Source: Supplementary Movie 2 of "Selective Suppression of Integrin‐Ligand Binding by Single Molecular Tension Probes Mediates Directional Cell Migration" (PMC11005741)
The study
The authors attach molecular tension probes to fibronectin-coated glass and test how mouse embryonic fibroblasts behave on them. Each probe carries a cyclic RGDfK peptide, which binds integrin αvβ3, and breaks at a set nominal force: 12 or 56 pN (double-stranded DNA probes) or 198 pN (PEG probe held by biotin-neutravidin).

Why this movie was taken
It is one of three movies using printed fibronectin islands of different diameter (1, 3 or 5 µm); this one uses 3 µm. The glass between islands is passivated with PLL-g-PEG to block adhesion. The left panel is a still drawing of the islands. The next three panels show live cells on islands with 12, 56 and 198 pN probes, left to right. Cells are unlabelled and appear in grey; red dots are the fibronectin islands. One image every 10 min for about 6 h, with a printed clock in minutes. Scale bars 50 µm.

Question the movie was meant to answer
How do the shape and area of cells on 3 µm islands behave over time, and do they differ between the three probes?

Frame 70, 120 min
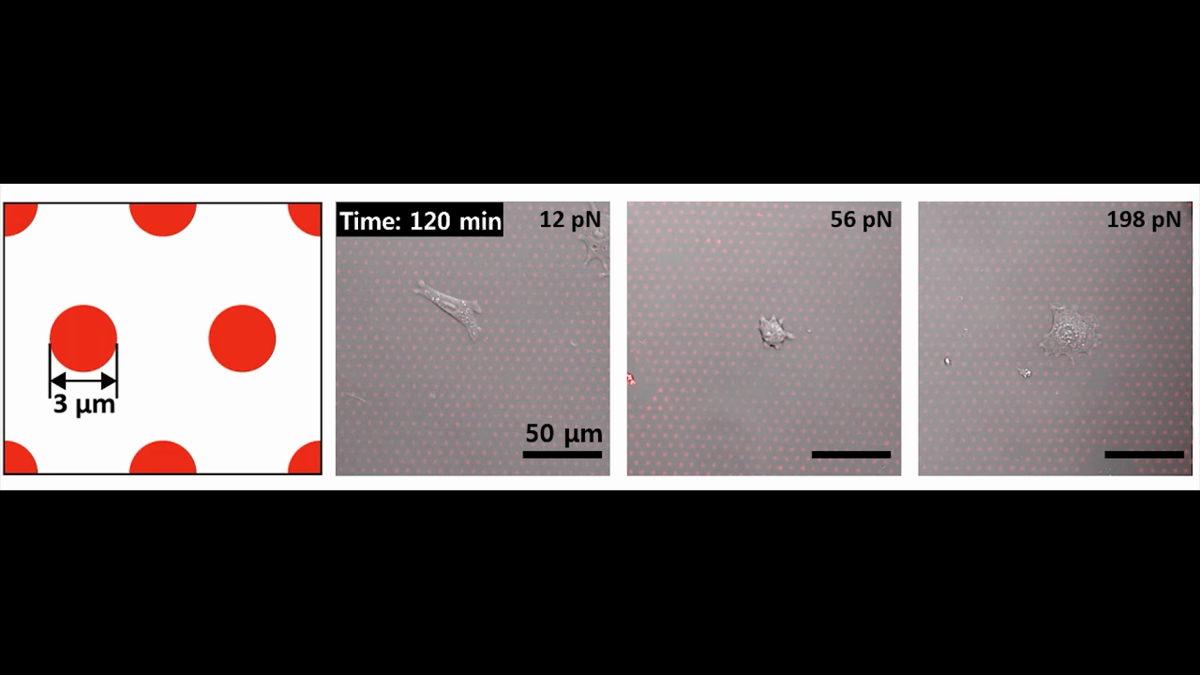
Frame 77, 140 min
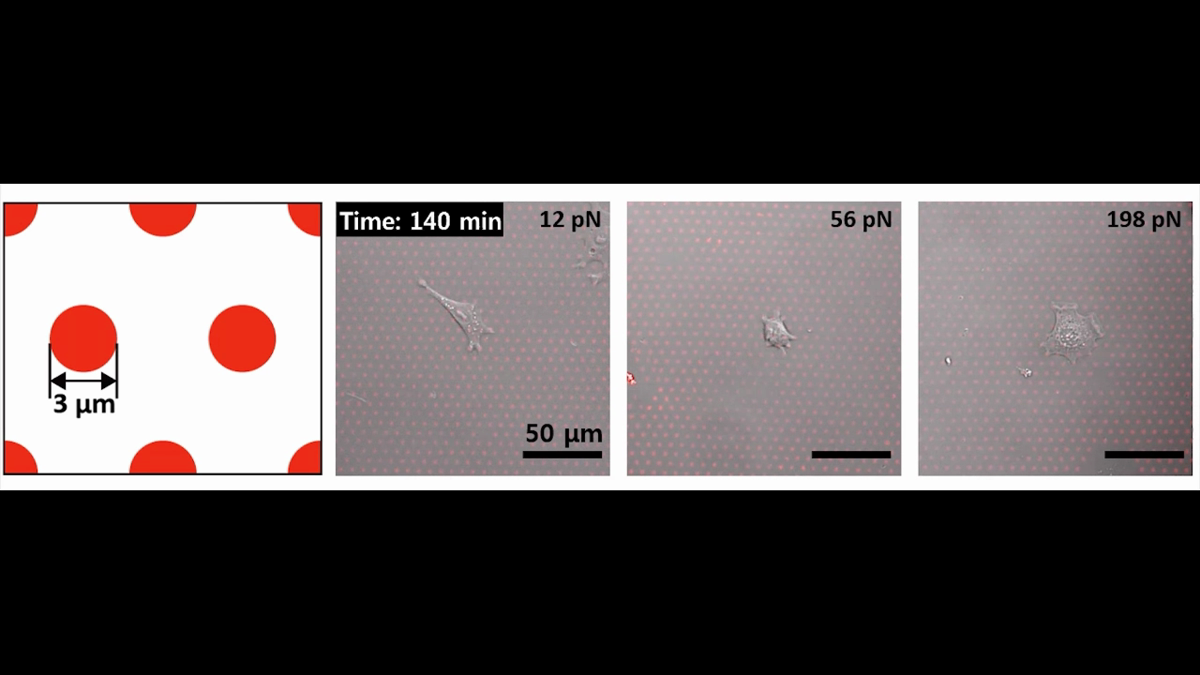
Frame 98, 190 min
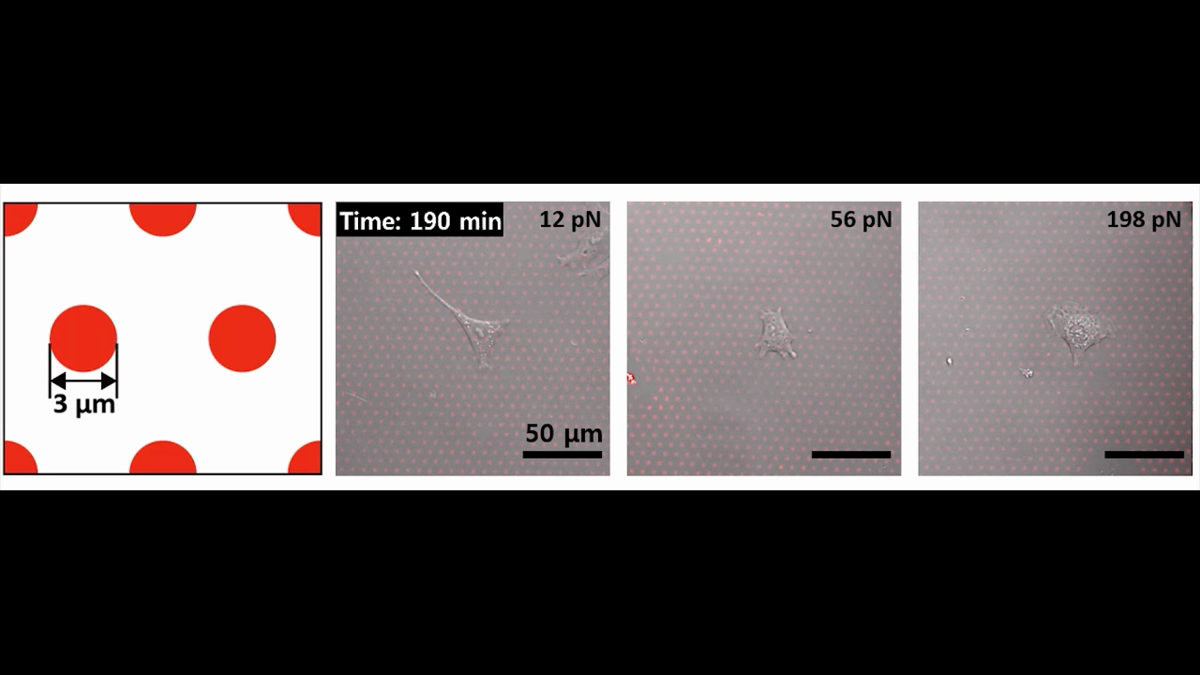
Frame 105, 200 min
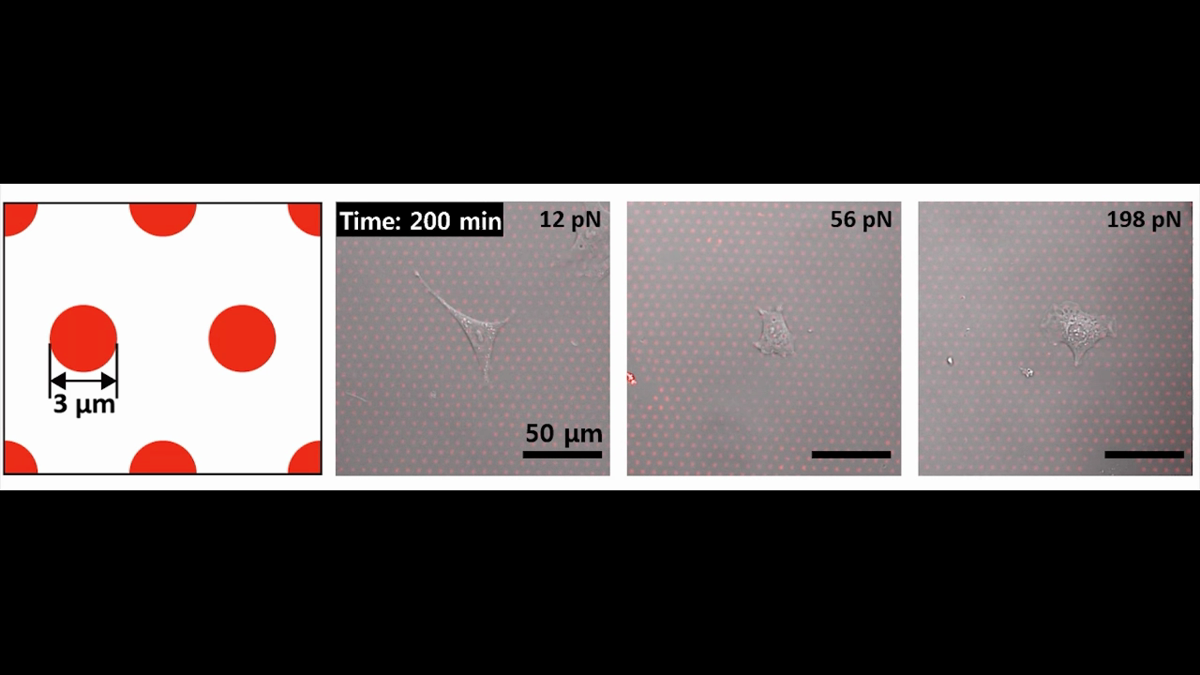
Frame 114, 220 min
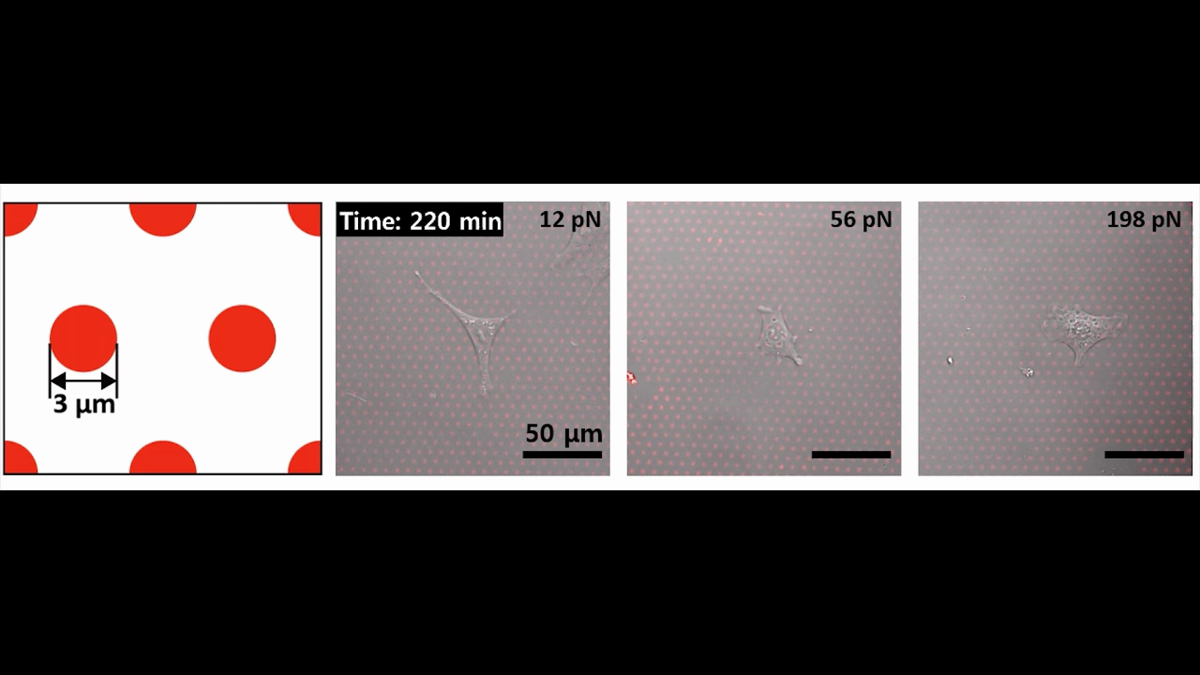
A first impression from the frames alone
The cell on the strongest probe releases a row of neighbouring contacts within one 10 min interval, as its opposite edge switches to a broad sheet. Seen: at 160 min (frame 87) the lower flank still has several island-associated corners. At 170 min (frame 92) they are gone together, and one smooth arc runs from the upper end to a single remaining leg. In the same interval the narrow, straight top band becomes a broad, lobed sheet. I see no obvious retraction strands or debris on the vacated islands. Established: fibroblast rear detachment can be cooperative because neighbours inherit the load of a failed contact, and released tension and membrane can favour protrusion elsewhere. Inference: release here is unlikely to be set by the 198 pN tether alone. It is more likely active disassembly, or failure of the integrin bond or its intracellular links. Protrusion may instead have come first and pulled the flank off; 10 min sampling cannot order the two.

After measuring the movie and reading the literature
A cell flank lets go in steps
One fibroblast standing on tiny fibronectin dots pulled a lower corner off four neighbouring dots between two pictures taken 10 minutes apart, but the letting-go began a picture earlier and ended a picture later, the cell did not spread more than usual in that step, and it looks like ordinary fibroblast crawling.

What cannot be tested comes first. With 10 min steps and no adhesion, actin, force or probe label, this movie cannot show why contacts let go, or which came first inside a step. The one test of coupling that I could run came out against the claim.

The event is real, in one cell. Between two consecutive images (f90 and f91, 160 and 170 min) the lower-left corner of the 198 pN cell leaves four neighbouring islands and the edge becomes a smooth arc ending in one leg, while islands and debris stay put. By hand tracing about 207 um2 is lost there, 176 um2 is gained elsewhere, and area falls from 972 to 916 um2.

Three parts of the first reading do not hold. The flank did not let go within one interval: one island on it was bare a step earlier, and the right end of the lower row went a step later. The new sheet is not opposite: part lies on the same flank just above the vacated islands, with the rest at the top and right. And the top band was already protruding. The step is not exceptional either: retraction ranks 4th of 35, and protrusion was exceeded in 22 of 35 steps. Across steps, retraction is not linked to more protrusion in the same or next step. The automatic outline is imperfect, so this weakens the idea without excluding it.

On the tether, the first reader is half right. The paper shows 198 pN probes lost in patches at the cell edge, so rupture may contribute. But probes are sparse and bare fibronectin is present, so it is unlikely to act alone. The red dots are rhodamine-fibronectin, so they say nothing about probes. Red on vacated islands is within 2.4 SD of free islands, although two dimmed at release.

Flank release is seen in 3 of 12 central cells in Movies 1-4, including one at 56 pN on unpatterned fibronectin; a sheet widening in the same step is seen in 1 of those 3. In Movie 3 the opposite lobes shrink instead.

The source paper plots mean area only (Figure 2, Supplementary Figure 4). The nearest paper I opened, PMC7463699, says fibroblasts commonly polarise by forming a retracting rear. I read this as ordinary polarisation on separate contacts. Cooperative load transfer remains an untested inference.

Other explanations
1. Release favours the sheet (freed tension or membrane). Needs more protrusion during or after retraction. Ran it, and it came out against: protrusion in the step below median (197 against 277 px), same-step correlation rho = -0.19 (p = 0.27, 35 steps), retraction to next protrusion rho = 0.10 (p = 0.58). For: the upper-left sheet does appear in the same step. About 0.15 as contributor (lowered from 0.3); 0.05 that it started protrusion.
2. Sheet pulls the flank off. For: top band came first; protrusion precedes next-step retraction with rho = 0.42 (p = 0.014, 34 pairs), but mask error alone can produce this. Against: new sheet lies on the same flank. About 0.25 as contributor.
3. Rupture of 198 pN tethers. For: the paper's probe channel shows them lost in patches at the cell edge. Against: 1% biotin-antibody with bare fibronectin also present; flank release also at 56 pN. Sole cause 0.05; contributor 0.4. Not testable here: the red is rhodamine-fibronectin.
4. Fibronectin torn off the glass. Against: vacated islands are within 2.4 SD of free ones; for, weakly: 190 and 296 dimmed. About 0.04.
5. Splice, drift or focus. Against: pattern and debris fixed. About 0.01.

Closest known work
Nearest: PMC7463699 (opened), spreading fibroblasts. It states that spontaneous polarity mostly begins by forming the rear, by local tension and edge retraction, before the front is set. Same: one flank turns quiescent and concave while protrusion concentrates elsewhere. Differs: uniform matrix, no islands or tension probes; here the top band came before the main release. 
PMC10881163 (opened): fibroblast retractions called irregular, abrupt, often passive release of adhesions. Differs: keratinocyte Cdc42 study. 
PMC3181263 (opened): mouse fibroblasts on 250 nm-2 um RGD squares; no release timing. 
PMC4766498 (opened): induced protrusion/retraction, signalling only. 
PMC2925891 (abstract only): cooperative bond clusters, theory. 
From memory and not found: Chen 1979, tail detachment induces spreading; untested lead. 
Left as new: only that it is seen on 3 um islands with a 198 pN probe, in one cell.

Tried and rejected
Retraction-protrusion coupling across all 35 steps: no positive link. Automatic area and island occupancy: bumpy, misses thin sheet later. Red loss as a probe-loss test: the dye is on fibronectin, so it cannot test probes. Bright dot on island 79 as a membrane remnant: partly there before. Movie 3 as a repeat with persisting opposite lobes: withdrawn. Ordering within the step: not possible at 10 min.

